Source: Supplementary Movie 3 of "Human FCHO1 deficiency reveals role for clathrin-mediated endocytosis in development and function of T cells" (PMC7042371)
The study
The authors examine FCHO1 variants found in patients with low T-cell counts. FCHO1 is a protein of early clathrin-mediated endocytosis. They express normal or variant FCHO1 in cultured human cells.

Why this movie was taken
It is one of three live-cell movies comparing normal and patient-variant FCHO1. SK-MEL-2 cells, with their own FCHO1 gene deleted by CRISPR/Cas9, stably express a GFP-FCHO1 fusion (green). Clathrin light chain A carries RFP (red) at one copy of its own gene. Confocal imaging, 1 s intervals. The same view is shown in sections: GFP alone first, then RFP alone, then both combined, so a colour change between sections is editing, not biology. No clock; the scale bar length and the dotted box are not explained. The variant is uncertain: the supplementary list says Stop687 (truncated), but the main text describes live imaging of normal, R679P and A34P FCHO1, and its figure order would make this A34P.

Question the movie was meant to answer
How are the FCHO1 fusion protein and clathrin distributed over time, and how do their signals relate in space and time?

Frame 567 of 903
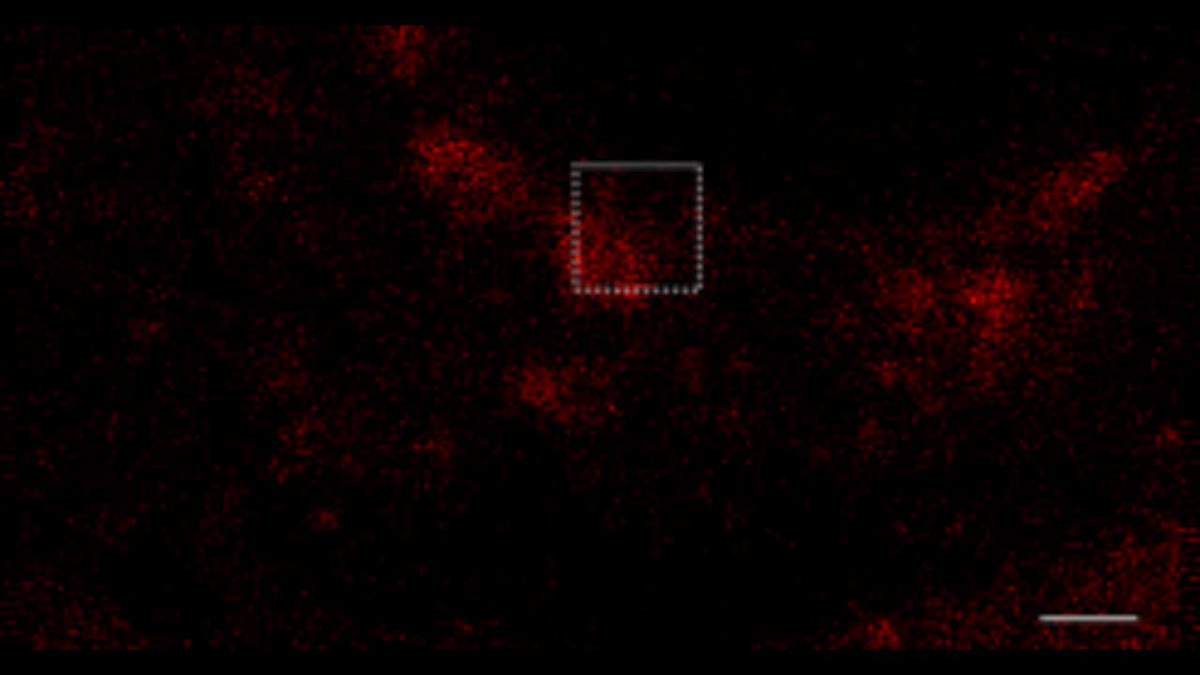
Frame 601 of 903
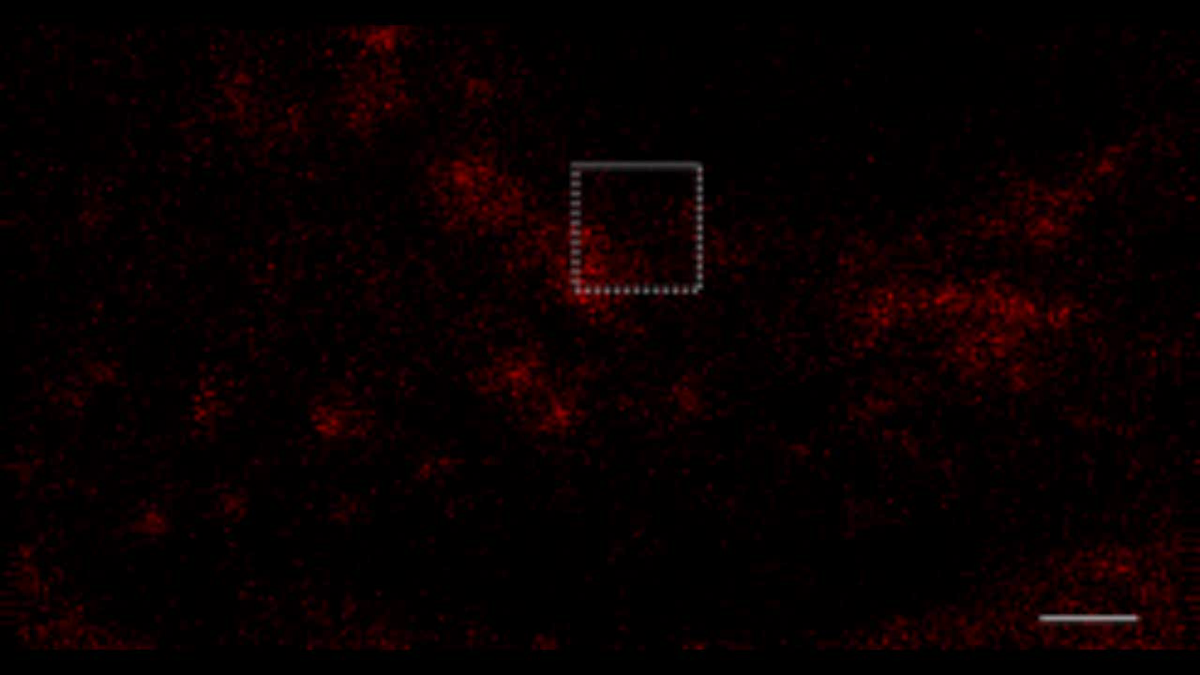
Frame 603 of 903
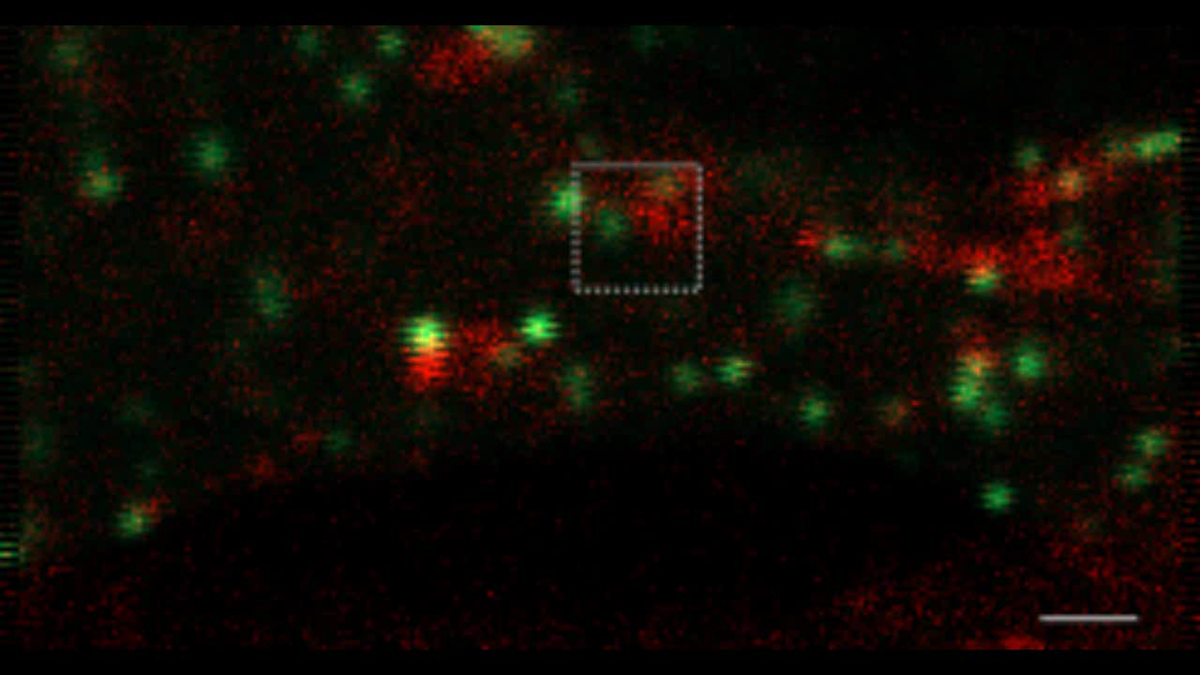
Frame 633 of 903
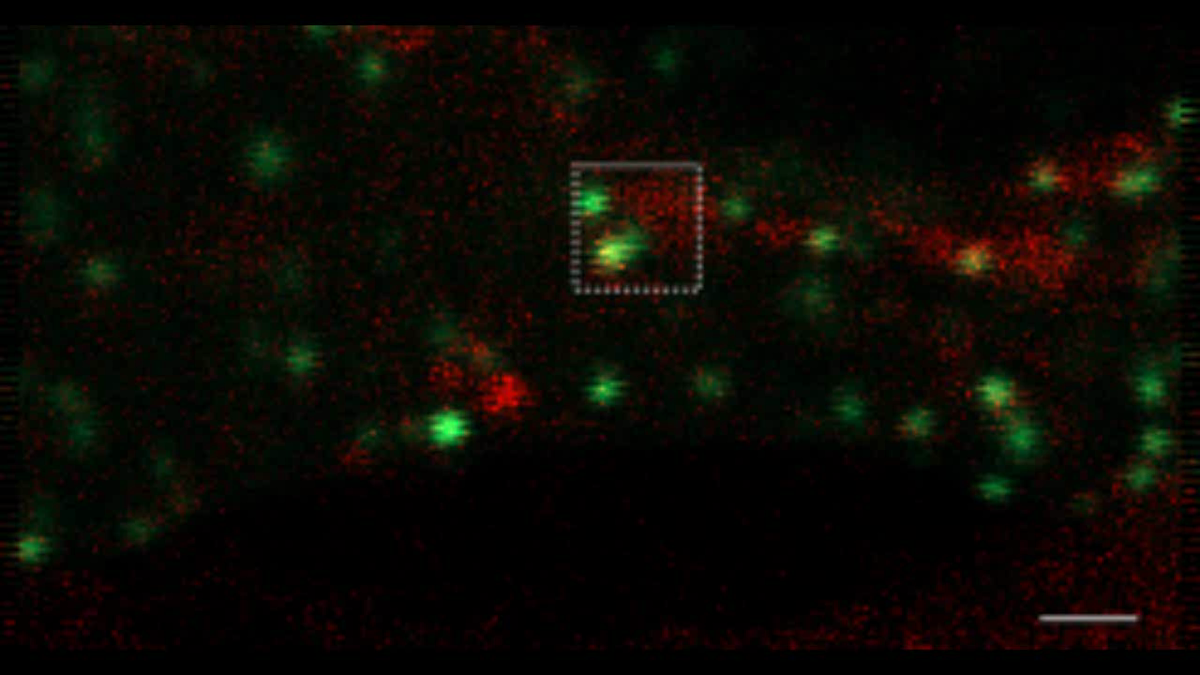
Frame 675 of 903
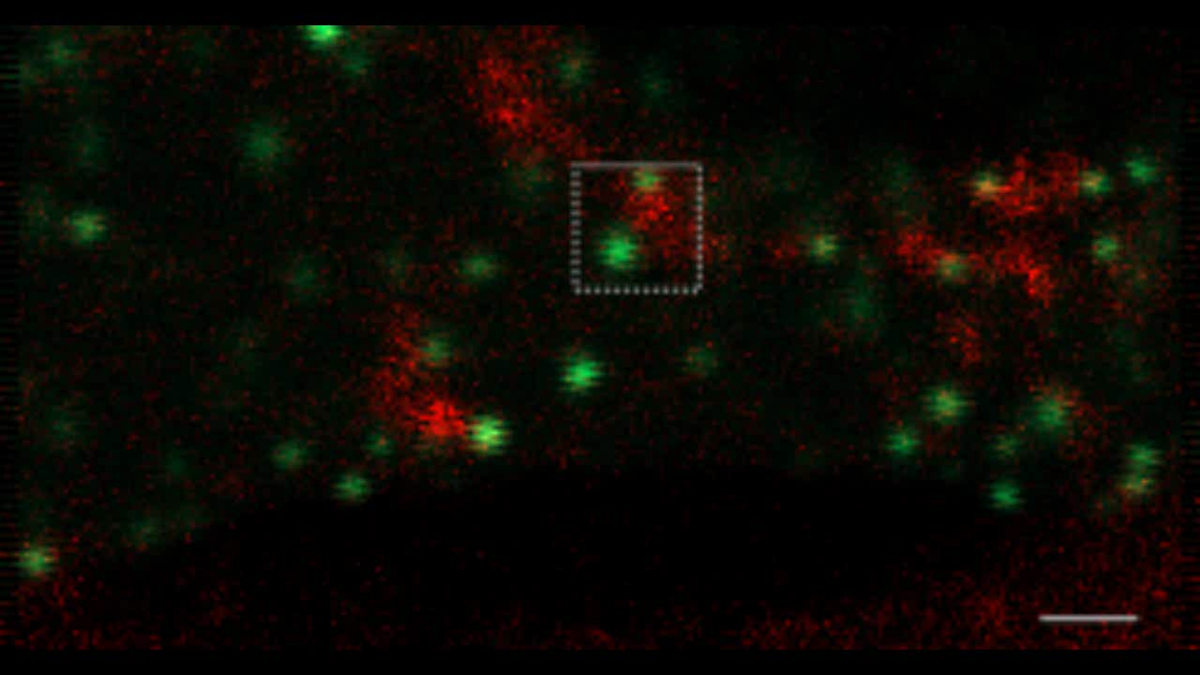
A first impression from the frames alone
Small clathrin spots coinciding one to one with FCHO1 bodies become easier to see at the end of the recording. Seen: at frame 601 several small clathrin spots lie at the positions of FCHO1 bodies in frame 301. One is distinctly clathrin-rich at frame 903 although its FCHO1 signal is modest. Similar spots are sparse at frame 303, while total clathrin has dimmed and the large structures are weaker. Inference: bodies might slowly collect clathrin, as a condensate taking in a client or as small coats forming late. The clathrin-rich, FCHO1-modest body is hard to explain by spill-over. A focal shift that brings more bodies into sharp focus is the main alternative, because more FCHO1 bodies are in focus late too.

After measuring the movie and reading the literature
More bodies in view, little extra clathrin each
In one movie of one cell, small red clathrin-channel spots on green FCHO1 bodies become about three times more numerous late on, mainly because more bodies come into view away from large clathrin structures; no large gain of red per body is seen, though a modest gain cannot be excluded.

FCHO1 normally helps start clathrin coats at the cell surface. This movie looks like the A34P mutant, which forms discrete bodies in the cytoplasm. The first reader saw clathrin spots on these bodies becoming clearer late and suggested slow collection of clathrin.

The decisive control, a cell with GFP but no RFP, is not available, and neither other movie has bodies (0 of 2). Everything below is one cell.

Seen: the spots are real in the image and belong to the bodies. Red at bodies falls from 8.94 to below 1 when the sections are shifted by 60 s, and in 35 of 47 clear tracks it exceeds every displaced position moving with the body. Coincident clear spots in the lower cytoplasm rise from about 1.8 to 5.7 per frame.

Seen: most of that rise is number. Bodies on clear background rise 2.8-fold while red per green stays 0.160 to 0.162. Comparing 80 early with 187 late tracks gives 1.01, interval 0.74 to 1.38. A rule fitted early predicts 9.1 visible bodies per frame at the end; 8.3 are seen.

Limits: red dims about 18%. If red on bodies is all RFP, the corrected estimate is 1.18 (0.86 to 1.63), and brighter bodies show slight raw rises. Injected rises of 25% are missed, 50% borderline, doubling detected. A modest gain therefore stays possible; a doubling does not.

The clathrin-rich body at frame 903 (one body) stands out in the last frame only, after 20 s on or beside a moving clathrin patch. Overlap or contact explains it best.

Untested: why more bodies appear, and what the red is. Focus sharpness is flat; a depth shift is plausible, since A34P bodies vary with depth. Proportionality to green suits spill-over, and sequential scanning is not stated. Yet 25 of 47 clear tracks depart from a single red/green slope, and 11 bright ones keep ratios between 0.06 and 0.30. A subset may carry clathrin throughout, or display scaling, saturation or depth may matter.

The paper says A34P bodies fail to interact with clathrin and plots a flat trace; its fixed-cell coefficient is not zero and Supplementary Fig. 7 has yellow spots. The nearest opened related work, yeast Ede1 condensates, concerns another protein.

Conclusion: the late rise is mainly a counting effect; slow clathrin collection is not supported.

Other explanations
1. Slow clathrin uptake (about 12%). For: dimming-corrected point estimate 1.18; small rises in brighter bodies. Against: raw 1.01; no within-track rise (92 tracks, p=0.55; 47 clear, p=0.66), though that test misses an injected doubling (p=0.18).

2. GFP spill-over as main source of the red on bodies (about 50%; a question of origin). For: red rises with green, similar early and late; similar mean profile; Methods give 488/561 lines and a dual 525/50, 605/70 filter, with sequential scanning not stated. Against as sole source: around one common slope (0.158), 25 of 47 clear tracks deviate by more than twice the displaced-control spread (9 above, 16 below); 11 bright tracks span 0.06-0.30, with half-to-half correlation 0.86. Unknown display offset or gamma, saturation or depth could contribute. Test needed and not available: GFP-only cell.

3. Real clathrin on a subset from the start (about 35%). For: that persistent inequality, not explained by brightness or red background. Against: low-ratio bodies outnumber high-ratio ones (16 to 9), and no single-colour control.

4. Overlap with large clathrin structures: higher ratios in red-rich regions (about 0.26-0.33 against 0.13-0.17 in clear ones; a check, before the box border was removed) and probably the frame-903 body (about 75%). Not the clear-zone average.

5. Sharper focus late: unlikely.

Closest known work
PMC7042371 (source, opened): nearest. Same cells and bodies, reports no clathrin interaction; differs in not measuring red per body over 300 s.
PMC9064294 (opened in passages): excess yeast Ede1 (Eps15 homologue) condensates recruit Syp1 (FCHo homologue) and other coat proteins; different organism and scaffold; no clathrin gain over time in the passages read.
PMC4215538 (opened in passages): misplaced FCHO1 fragments recruit AP-2 and Eps15 to internal membranes; not A34P bodies.
PMC4921775, PMC6524969, PMC9054013: search results only, not opened.
Left as new: nothing established; only the unequal, persistent red/green ratio of bodies, origin untested.

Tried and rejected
First pass suggested more red per body in the low-background class (6.1 to 8.3); not kept as a ratio to green once grouped and cleaned. Detections on the white box border contaminated; removed (6208 of 7213 kept) and the time-shift, brightness and ratio tests repeated: the long-shift residue of about 3 fell below 1. Within-track trend underpowered. Five background limits, including one scaled for bleaching, and all bodies: raw 0.95-1.03. Ratio against brightness or background: no clear relation (over all clear tracks a weak one with vertical position, rho 0.29, p=0.02, and with green, rho 0.23, p=0.07). Literature searches found no mammalian FCHO1 body gaining clathrin; the spill-over search found nothing usable.

